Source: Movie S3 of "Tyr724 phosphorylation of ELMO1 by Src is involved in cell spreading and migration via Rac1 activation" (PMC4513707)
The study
The authors ask whether Src-family kinases phosphorylate tyrosines of ELMO1, a partner of Dock180 in activating the small GTPase Rac1, and whether this matters for Rac1 activity and cell behaviour on extracellular matrix. They use HEK293T cells and stable NIH3T3 mouse fibroblast lines.

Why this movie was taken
It is one of three matching movies (control, wild-type ELMO1, mutant). This one shows live NIH3T3 cells stably expressing Flag-Dock180 plus ELMO1 Y724F, in which tyrosine 724 is replaced by phenylalanine and so cannot be phosphorylated. Cells were trypsinized, kept in suspension for 30 min, then seeded on glass-based dishes coated with 10 µg/ml fibronectin; filming began immediately after re-plating. Single panel, differential interference contrast (DIC), greyscale, no fluorescent marker. One image per minute for 1 h (61 frames); the printed clock runs from 00:00 to 01:00 (hours:minutes). No scale bar is given.

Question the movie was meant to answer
How do the shape, outline and area of cells carrying this mutant ELMO1 behave during the first hour on fibronectin?

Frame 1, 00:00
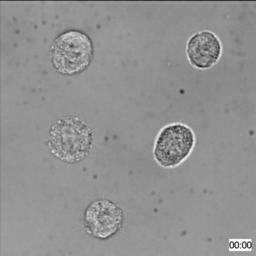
These NIH3T3 fibroblasts are at the start of adhesion: all five are rounded and separate, and none has a broad lamellipodium. Trypsin and suspension removed their matrix contacts, and fibronectin now gives their integrins a ligand again. In fibroblasts generally, integrin binding activates FAK and Src-family kinases. ELMO1 and Dock180 then work together as an exchange factor that loads Rac1 with GTP, and Rac1 drives Arp2/3-dependent branched actin, which pushes the membrane outward while new adhesions anchor it. A ball thereby becomes a flat, thin-edged cell.

Here Dock180 is supplied with ELMO1 whose tyrosine 724 cannot be phosphorylated, so the movie probes whether losing that site alters spreading. Endogenous ELMO proteins may still contribute, and the control and wild-type movies are needed for comparison.

The cells do not all sit at the same height. The two on the right have smooth outlines with bright rims, while the three on the left have granular margins and weaker rims; this contrast depends on where each cell lies relative to the focal plane, so it does not tell us by itself which have settled further onto the fibronectin. Fine straight fibres radiate from the lowest cell and, more faintly, its neighbour above; they are probably filopodia touching the fibronectin before any sheet-like protrusion forms.

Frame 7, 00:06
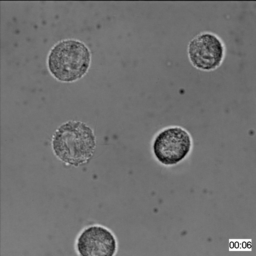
The cells are still in the weak, early phase of attachment: after six minutes none has clearly enlarged or put out a broad lamellipodium. The lowest cell slides by about half its diameter, mostly between 00:01 and 00:05, and then stops. Its neighbours do not move with it, so this is not a stage shift, and its contacts were not holding it. With no leading lamella and a speed high for a crawling fibroblast, passive drift or rolling is likelier than migration. The upper-left cell also shifts, mostly after 00:03. Both gain bright rims while the middle-left cell keeps its granular look, so these two probably change height individually, perhaps sinking onto the fibronectin; if so, the sliding ends as the lowest cell lands.

The middle-left cell moves little and keeps a few fine fibres, probably filopodia or tethers. The oval cell opposite becomes nearly round, perhaps because actomyosin tension in its cortex outweighs its few adhesions, or because it tilts. A faint skirt beneath it could be the first thin protrusion or just out-of-focus halo. This delay alone cannot be attributed to Y724F.

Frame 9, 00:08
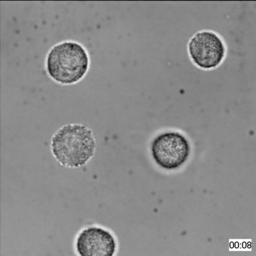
The cells are still held by weak contacts, and none has clearly gained area over these two minutes. The round cell opposite the middle-left one completes its rounding and shifts by roughly a tenth of its diameter, so its adhesions still let the body move. Its rim has become a broad halo around nearly the whole cell, as expected when its body moves further out of the focal plane. Beyond that halo, on the side away from the middle-left cell, a faint curved band appears at 00:07 and stands farther out at 00:08; it may be a first thin protrusion seen out of focus.

The lowest cell has stopped sliding and stays in place. New integrin–fibronectin bonds may have caught it, although the drift may simply have ended.

The middle-left cell keeps its beaded margin, probably microvilli or small blebs that store the folded membrane of a rounded cell. Its fine fibres change place and visibility from minute to minute, as probing filopodia could, though focus may contribute. No sharp lamellipodium is visible yet, and this stage says nothing specific about Y724F.

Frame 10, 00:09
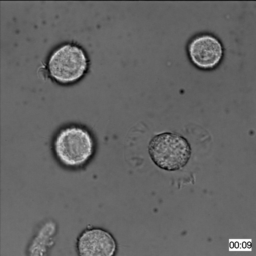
The round cell opposite the middle-left one is already spreading: thin, fan-like lamellae reach up to about half a cell diameter from its body on both sides, and short ridges lie below it. The focal plane shifted this minute, reversing the rims' contrast, so much of this sheet was probably present but hidden, as the faint outer band of the last two minutes suggested; full growth in one minute would be unusually fast for a fibroblast.

The cell body stays rounded while flat membrane advances around it, as expected when Rac1–Arp2/3 actin assembly pushes the edge over new integrin contacts. The ridges are probably microspikes or small ruffles. Y724F evidently does not abolish protrusion, although endogenous ELMO may contribute.

The upper-left cell shows spikes and a small curved protrusion on its outer side, perhaps an early lamellipodium. The other three resident cells lack a clear sheet. With the fans now in focus near the glass, the middle-left cell carries the broadest dark halo, so its body probably stands highest and has settled least; cells start spreading at different times partly because they land at different times. An elongated body beside the lowest cell probably drifted in.

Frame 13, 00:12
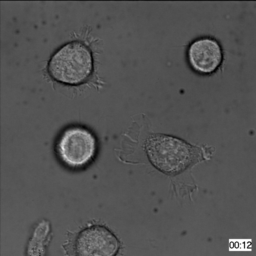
The most advanced cell now both extends and retracts membrane. Its fan on the side away from the middle-left cell ruffles by 00:10, then gathers into a narrow, crumpled tip. Its body draws out toward that tip into a teardrop by 00:12, so the tip probably holds on fibronectin while actomyosin contraction pulls on it. The opposite fan folds at 00:11 and then reaches slightly farther, and a third fan opens below. In other fibroblasts, lamellipodia that fail to anchor fold back as ruffles; here Rac1-driven actin assembly may be outpacing adhesion.

The upper-left cell surrounds itself with filopodia-like spikes, with faint membrane between some. Its body becomes a rounded triangle and its bright rim fades, consistent with flattening. The small curved protrusion noted earlier did not become a stable lamellipodium. The lowest cell begins similarly, while the other two stay round.

Protrusion is thus active but patchy and unsynchronised; whether Y724F contributes needs the companion movies.

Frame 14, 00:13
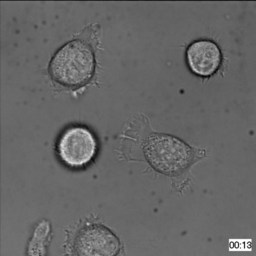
The upper-left cell moves from spikes to its first clear lamella. Membrane now fills the zone at its upper right where filopodia-like spikes stood a minute ago, reaching roughly as far as they did. The spikes probably made the first fibronectin contacts and membrane then filled in between them, although faint membrane may already have been there. Rac1–Arp2/3 actin may drive the filling, but fibroblasts lacking Rac1 also spread by extending filopodia and advancing veils of cytoplasm between them (PMC3817791), so this sequence alone does not report Rac1 activity. A bright fold on the opposite side is probably a ruffle or bleb lifting off the glass.

The most advanced cell loses ground on two sides. Its narrow tip pulls back toward the body and its lower fan shrinks and crumples, while the fan facing the middle-left cell persists with sharper ridges. The tip was therefore anchored less firmly than I suggested; contraction probably overcame its adhesions.

The upper-right cell shows more spikes, and the lowest cell's fringe widens slightly. The middle-left cell remains round, so spreading is still unsynchronised.

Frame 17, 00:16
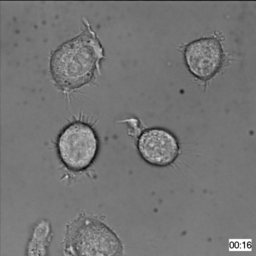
The most advanced cell loses its foothold and rounds up again. By 00:14 its tip and lower fan have withdrawn, leaving fine straight lines that are probably retraction fibres still stuck to fibronectin. The remaining fan folds from its edge, crumples by 00:15 and narrows to a bright stalk by 00:16, while the body shrinks, regains a dark rim and shifts toward it. Actomyosin contraction probably beat adhesions that had not matured, so the fan's sharp ridges at 00:13 were likely early folding.

The upper-left cell's lamella also folds into a ruffle at 00:14, but here the body broadens behind it and its interior shows more clearly, as in flattening. A protrusion on its opposite side bulges at 00:15 and is gone a minute later, leaving fibres.

The middle-left cell finally elongates slightly and bears spikes at both ends; the upper-right becomes angular, and the lowest cell's fringe fills into a lamella. Protrusion continues across the group, but stable anchorage lags; a Y724F effect remains unproven.

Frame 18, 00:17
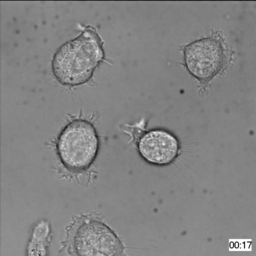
The group splits between cells that gain membrane on fibronectin and cells that lose it. The lowest cell's lamella widens into a scalloped, spike-edged skirt, and the upper-right cell fills the spiky zone on its outer side with a similar thin fringe while its dark rim fades, as expected if it flattens. Here too, spikes precede the sheet. Filopodia-like contacts may guide Rac1–Arp2/3 protrusion, or the cells may be using the filopodium-and-veil route that fibroblasts keep even without Rac1 (PMC3817791); unlabelled images cannot separate these. The middle-left cell follows: its spikes bend and fork, and small loops of membrane appear between them at its lower end, though its body barely enlarges.

The upper-left cell instead contracts. Its ruffle collapses against the body, its opposite margin draws inward, and the fibres there shorten or vanish, so the flattening I described at 00:16 was not yet stable. The once most advanced cell stays rounded; its stalk opens into several crumpled prongs that probably mix renewed protrusion with folding, while its opposite fibres persist.

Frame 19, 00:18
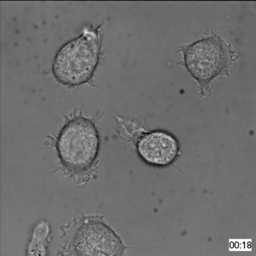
The cell that had rounded up re-spreads from its one remaining foothold. Its crumpled prongs open within a minute into a broader, thinner fan that reaches farther toward the middle-left cell, with folds still crossing it. Rac1–Arp2/3 actin assembly can therefore probably restart quickly where some adhesion survives, so the earlier collapse was not a lasting loss of protrusive ability. The body stays tall and dark-rimmed, and the fibres on its far side persist, so this is local protrusion without whole-cell flattening.

The upper-left cell keeps contracting: its lamellar shoulder and the long spikes there pull in, leaving a teardrop with a bright ruffle and a thin pointed projection at its apex, perhaps a strand still held on fibronectin.

The lowest cell's scalloped skirt widens on one side while its opposite corner sharpens into a fibre. The middle-left cell gains membrane loops between its upper spikes, and its lower loops become a crumpled fringe. The upper-right cell's fringe folds and rearranges with little net gain.

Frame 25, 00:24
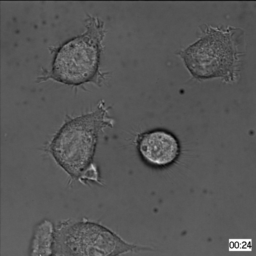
Most of the group now converts spiky contacts into anchored, flattened shape, while the earliest spreader fails again. The middle-left cell changes most: it draws out at both ends by 00:21, then becomes angular, with a broad lamella at its upper corner. Its dark rim fades and its interior becomes clearer, so protrusion is now probably matched by adhesions that bear actomyosin tension. Bright folds at two corners show that some membrane still ruffles off the glass.

The upper-right cell loses its lower tip and merges its outer fringe into one wide front. The lowest cell's skirt fills in beside its elongated neighbour as its opposite corner stretches into a tapered tail. The upper-left cell's apical ruffle gives way to a spiky neck, and new spikes appear at its lower corners.

The round cell's re-spreading at 00:18 was brief: its fan collapses within a minute, reopens as spikes, splits and is almost gone by 00:24. A dark round inclusion near its base could be a macropinosome formed by folding ruffles.

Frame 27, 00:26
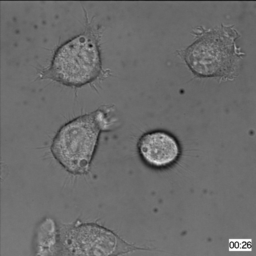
Ruffling membrane is now probably being taken into the cell. In the middle-left cell, the bright ruffle that enclosed a small space at its lower corner closes by 00:25, and a large round vacuole sits at its base. It persists at 00:26, as expected of a macropinosome: Rac1-driven actin raises the folds, which then fuse around fluid. A similar vacuole appears beside the upper-left cell's collapsing neck, and the round cell keeps its inclusion, which makes my macropinosome reading more likely, though no fluid tracer confirms it.

The middle-left cell's upper lamella folds into a wall at 00:25 and is a blurred flap by 00:26, probably lifted off the glass. Its edge was therefore less well anchored than I suggested at 00:24, although the body stays angular and flattened.

The upper-right cell's front also buckles into ruffles, while the round cell loses the last of its fan. Protrusion continues, but little of it becomes lasting spread area; a Y724F effect still needs the comparison movies.

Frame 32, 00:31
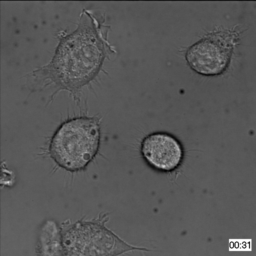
The cells trade places again: the upper-left one re-spreads while two others round up. From 00:28 its spikes lengthen, and by 00:31 a lamella fills the zone around its former neck, ending in a long ruffle. Its dark rim nearly disappears and its interior clears, so the body is flattening behind the protrusion. The earlier contraction was therefore reversible, and probably left adhesions from which Rac1–Arp2/3 assembly could restart.

The middle-left cell's lifted flap shrinks to a bright knot by 00:27 and is gone at 00:28, when an irregular vacuole appears at its base and then rounds up. That sequence strengthens the macropinosome reading. The body then loses its corners and regains a dark rim, so its flattening was temporary too.

The upper-right cell's broad front draws back to a crumpled, spiky cap with small dark vesicles beneath. The round cell offers only a small tuft of spikes, while the lowest keeps its tail and flattened body, so anchorage there is holding best.

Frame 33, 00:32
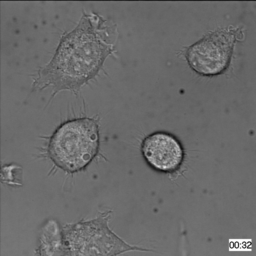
The upper-left and lowest cells gain membrane this minute, though at the upper-left cell's edge much of it is thin and folded. The upper-left cell pushes a very thin, round-edged sheet past the long ruffle of 00:31, which has broken into separate folds. Its opposite corner fills in between spikes, so the cell elongates into a polygon with almost no dark rim. Rac1–Arp2/3 actin is probably restarting protrusion from adhesions beneath the folded edge. The lowest cell draws out an angular upper corner, and the inward-curving margin between it and the tail suggests actomyosin tension between two anchored points.

The upper-right cell's body tapers into its crumpled cap, which ends in a small membrane loop. The middle-left cell stays round but sends a faint loop between its lower spikes. Its vacuoles persist, their brighter rims probably a focus effect. The round cell adds only a small fringe.

A ruffled sheet, probably from a neighbour mostly out of view, advances from the left edge within this minute. Fast protrusion is therefore still available to cells in this Y724F population.

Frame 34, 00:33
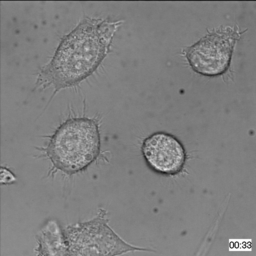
The upper-left cell gives up much of the membrane it had just gained. Its thin round-edged sheet and side corner are gone, replaced by a narrow, spike-tipped point, while the opposite lamella draws in around one long fibre. The polygon becomes a spindle with a slightly darker rim and many straight fibres along its margin. Actomyosin tension is probably pulling in edges between a few surviving adhesions at the two ends.

The ruffled sheet at the left edge is also short-lived: a smooth, dark-rimmed wedge with an inclusion replaces it. The upper-right cell's loop gives way to spikes, and the lowest cell's upper corner shortens slightly while its tail holds.

In the middle-left cell one vacuole disappears and another fades, while the round cell shows a second. Macropinosomes can shrink or recycle, but a focus change could explain both. Lasting anchorage still lags protrusion.

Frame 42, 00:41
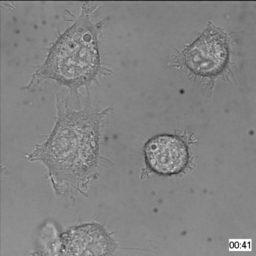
The middle-left cell now makes its strongest spread so far. Its spikes multiply until 00:37, its outline becomes polygonal by 00:38, and thin lamellae fill both ends by 00:40. The dark rim and the large vacuoles disappear while the nucleus shows through, so the body is flattening, probably because protrusion is now held by enough integrin adhesions. Spikes again come before sheet.

The upper-left cell rounds up first, and a large vacuole appears between 00:34 and 00:35 beside its collapsed ruffled end, then persists: another probable macropinosome. From 00:38 it re-extends along a new axis. Its lower strands reach the neighbour's protrusions by 00:40, but whether they adhere or merely overlap is unclear.

The lowest cell loses its upper corner, and its tail shrinks to fine fibres as the body rounds, so the anchorage I called the best was also temporary. On its other side ruffles fold up beyond the elongated body from 00:34 to 00:37, probably its own membrane working past or beneath that body. The upper-right cell exchanges its cap for spikes on several sides, and the round cell makes only small tufts. Y724F cells can clearly flatten, but not in synchrony.

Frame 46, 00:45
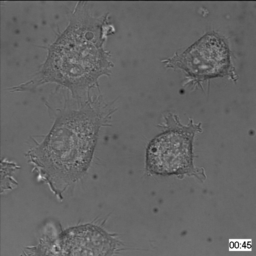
The round cell finally leaves its long rounded state. Its upper tuft fills with membrane by 00:43, then opens into a spike-edged fan, while its lower-left foothold extends and withdraws as another grows at the lower-right corner. The body turns angular, and its side between the two right-hand footholds straightens, as expected if actomyosin pulls between adhesions that now bear load. Its persistent vacuole shows that a probable macropinosome need not vanish when spreading resumes.

The upper-left cell broadens, loses most of its dark rim and draws one corner into a long process; the middle-left cell stays flat, with its nucleus visible. Both still fold membrane upward: the middle-left cell's lower-left lamella buckles into a long ruffle from 00:43, yet its body does not round up as it did after 00:26. Adhesions beneath the body are probably now strong enough to survive failure at the edge.

The upper-right cell becomes triangular but withdraws its lower protrusion into spikes. Anchorage is improving, still unevenly.

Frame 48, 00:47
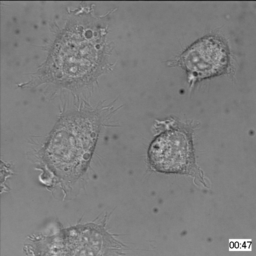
Protruding edges are again folding up faster than they anchor, and the folds probably feed fluid uptake. The middle-left cell's long ruffle thickens into a double wall by 00:46, then curls into a compact cup against the body by 00:47, leaving only faint membrane and spikes outside it. The body narrows there but stays flat, supporting firmer adhesion beneath it.

The upper-right cell gathers its lower spikes into a pronged fold that collapses to a bright stump, with a dark vacuole at its base: a likely macropinosome. Its other footholds shrink and the body rounds. Vacuoles also appear in the two left cells, some far from any active ruffle; focus shifts at 00:47, so these may be older ones coming into view.

The upper-left cell trades its side ruffle for a new one at its upper edge, while its long process shortens. The round cell's fan crumples, yet its lower-right foothold extends a thin, looped sheet, so its spreading is only partly lost.

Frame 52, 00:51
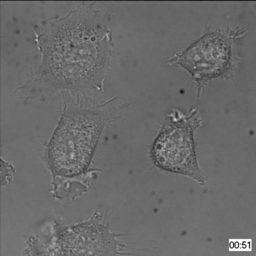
The cells now turn edge folding into net spread more often. The upper-left cell flattens furthest: from 00:48 thin lamella extends along its upper edge and both flanks, leaving only small ruffles at the rim and almost no dark border. Its large vacuole fades by 00:50, perhaps shrinking or leaving focus.

In the middle-left cell, the curled cup is nearly gone at 00:48 as a round vacuole appears at its base, strengthening the macropinosome reading. A broad lamella follows by 00:49, and its edge folds into a ruffle that thickens toward the body. Small sheets emerge ahead of it at 00:50 and merge into a new lamella by 00:51. Rac1–Arp2/3 assembly probably restarts beneath the fold, from surviving adhesions.

The round cell recovers, so the loss at 00:47 was brief: its body draws out toward both footholds into a triangle, probably under actomyosin tension. The upper-right cell regains pointed, spiky corners, while the lowest curls one small protrusion. A Y724F effect still needs the companion movies.

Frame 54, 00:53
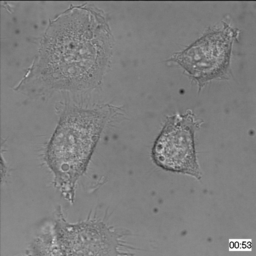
Adhesion beneath the body is now holding better than adhesion at the edge. The middle-left cell's new lamella collapses by 00:52 into a narrow, folded tongue and by 00:53 into a tapered tail packed with small vesicles, so I overrated its net gain at 00:51. Its body stays flat. The vacuole at the tail's base is not new: it sits where the one from 00:48 has been since the cup closed, and after looking dim and oval at 00:51 it is sharp and round again. A brief squeeze from the collapsing edge or a focus change could explain that minute, so this probable macropinosome has survived at least five minutes. A thin strip beside the tail may be shed membrane or drifting material.

The upper-left cell keeps its area while its ruffles relocate. Those on its flanks give way to folds along the upper margin, and another stretches from the tip of its long process to the body, edging membrane that now fills the corner between them. Rac1–Arp2/3 activity is probably shifting between edge sites.

The upper-right cell fills in between its lower spikes and loses more rim contrast, consistent with flattening. The round cell shortens both footholds slightly, while the lowest cell's curled protrusion withdraws, leaving spikes.

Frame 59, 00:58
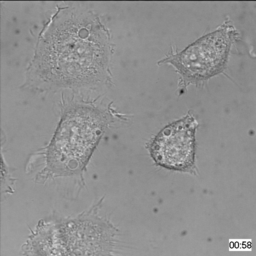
The upper-left cell keeps spreading while its edge ruffles and its stored vacuole reappears. Folds along its upper margin gather at one corner by 00:55 and tighten into a bright, ring-like knot at 00:56, as a closing macropinocytic cup could look. At 00:58 the knot is gone and a large round vacuole stands out about half a rounded-cell diameter inward. It lies close to where a large vacuole sat until 00:49 and where a faint outline of similar size showed from 00:53, so it may be that older vacuole returning to focus or swelling, perhaps by fusing with newly taken-up fluid. The cell stays flat, swaps its long process for a wider polygonal outline and raises a new ruffle on its other shoulder.

The middle-left cell pulls in its tail by 00:55, leaving fine fibres, yet its body remains flat and its own vacuole persists. From 00:57 spikes lengthen at its lower corners, with a small ruffled protrusion at one, so firm adhesion under the body probably lets protrusion restart. A thin ribbed sheet beside it at 00:58 lies on the path of blurred material drifting past, as the strip near the tail also does, so it is probably not part of the cell.

The round cell loses its lower foothold, narrows its fan to a stub and gathers more vacuoles. The upper-right cell draws out between opposite tips, while the lowest cell's upper corner withdraws as lamella widens around it.

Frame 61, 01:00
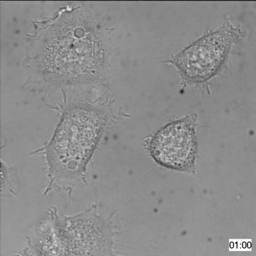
At one hour, these cells still make and fold membrane faster than they anchor it, so the group ends unevenly spread. The middle-left cell continues the restart at its lower end: its small corner ruffle breaks into spikes at 00:59, and by 01:00 thin membrane fills between longer spikes there. The ribbed sheet beside it is gone and a blurred scrap has moved on past the cell, which fits floating material. The upper-left cell pushes its shoulder outward, with loops and spikes merging into a long ruffle, and keeps its flat body and large vacuole.

The upper-right cell briefly fills in beside its pointed tip, then pulls back to a fibre, while its opposite end gains spikes. The round cell's bright stub becomes a thin taper and its largest vacuole fades, through shrinkage or focus. The lowest cell gains a clearer corner with an edge stretched behind it, probably under tension.

By rough outline, the upper-left cell now covers about four times its starting area, the middle-left and upper-right about two and a half times, and the round cell less than twice. Protrusion and flattening thus occur with Y724F, perhaps helped by endogenous ELMO; whether the mutation slows or destabilises spreading requires areas from all three movies.

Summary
Fibroblasts spread when integrins bind fibronectin and signal through FAK and Src-family kinases. ELMO–Dock180 loads Rac1, Arp2/3 actin pushes the membrane out, and new adhesions must hold it against actomyosin tension. This pathway is known from other work; the movie shows only its mechanical outcome. All five cells began round (00:00), and the lowest slid on weak contacts until about 00:05. One cell had fans by 00:09, but lost its anchorage and rounded up by 00:16. Others grew filopodia-like spikes that filled with thin membrane (00:12–00:17). Until about 00:40, cells repeatedly protruded, ruffled and drew back: the middle-left cell flattened by 00:24, then rounded by 00:31. From about 00:41 to 00:45 the two left cells stayed flat even when their edges collapsed, probably because adhesions under the body had strengthened. At 01:00 these two were broad, the two right-hand cells still compact, and the lowest, partly out of view, had widened.

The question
Y724F cells change from round (00:00) to irregular, spike-edged polygons, triangles and teardrops (00:45, 01:00). Their outlines keep changing as lamellae form, ruffle and collapse (00:13–00:18, 00:24–00:33, 00:51–00:53). By rough hand outline, area at 01:00 is about fourfold the start in the upper-left cell, two and a half-fold in the middle-left and upper-right, and 1.7-fold in the once-round cell; about 2.8-fold for these four together. The companion movies look different. In the wild-type ELMO1 movie several cells carry broad, smooth-edged lamellae by 00:12, one already about sixfold its starting area, and all the original cells are flat by about 00:36. In the control movie spikes come first, but from about 00:16 lamellae widen and mostly hold; the four cells reach at least threefold together (nearer sixfold by hand outline), although one stays compact. So wild-type ELMO1 goes with faster, smoother spreading that Y724F does not reproduce, as expected if Y724 phosphorylation promotes Rac1 activation. One field of four to six cells per line, faint edges, overlapping cells and focus shifts make this suggestive, and no movie reports Rac1 activity. Whether Y724F is worse than control is less certain.

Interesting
1. Vacuoles appear where ruffles collapse (00:25–00:28, 00:48), suggesting that macropinocytosis accompanies failed protrusion, as shown for ruffles in mouse fibroblasts (PMC4689489). I am fairly confident. One such vacuole lasts from 00:48 to the end, and the large one in the upper-left cell at 00:58 may be an older one reappearing, so late vacuoles are not all new uptake. Vacuoles also occur in the companion movies. Fluorescent dextran with a membrane marker, with and without EIPA, would test it; counts across the three lines would show whether Y724F matters.

2. The first cell to spread reached nearly three times its starting area with its fans at 00:10, and ended below that. Early protrusion may outrun adhesion maturation and so predict little about final area. With one cell, confidence is low; in the wild-type movie the earliest spreader keeps its area. Tracking many cells with paxillin-GFP, and testing low-dose blebbistatin, could show whether contraction breaks young adhesions.

3. Spikes often precede sheets (00:12–00:17, 00:37–00:40). Fibroblasts without Rac1 spread by filopodia with veils advancing between them (PMC3817791), so spiky spreading here could mean that Rac1 output is low, rather than that Rac1 is driving the sheets. The control cells are spiky at first too, so confidence is low. A Rac1 activity sensor with TIRF imaging of adhesions and F-actin, plus Arp2/3 or formin inhibition, would separate these routes.

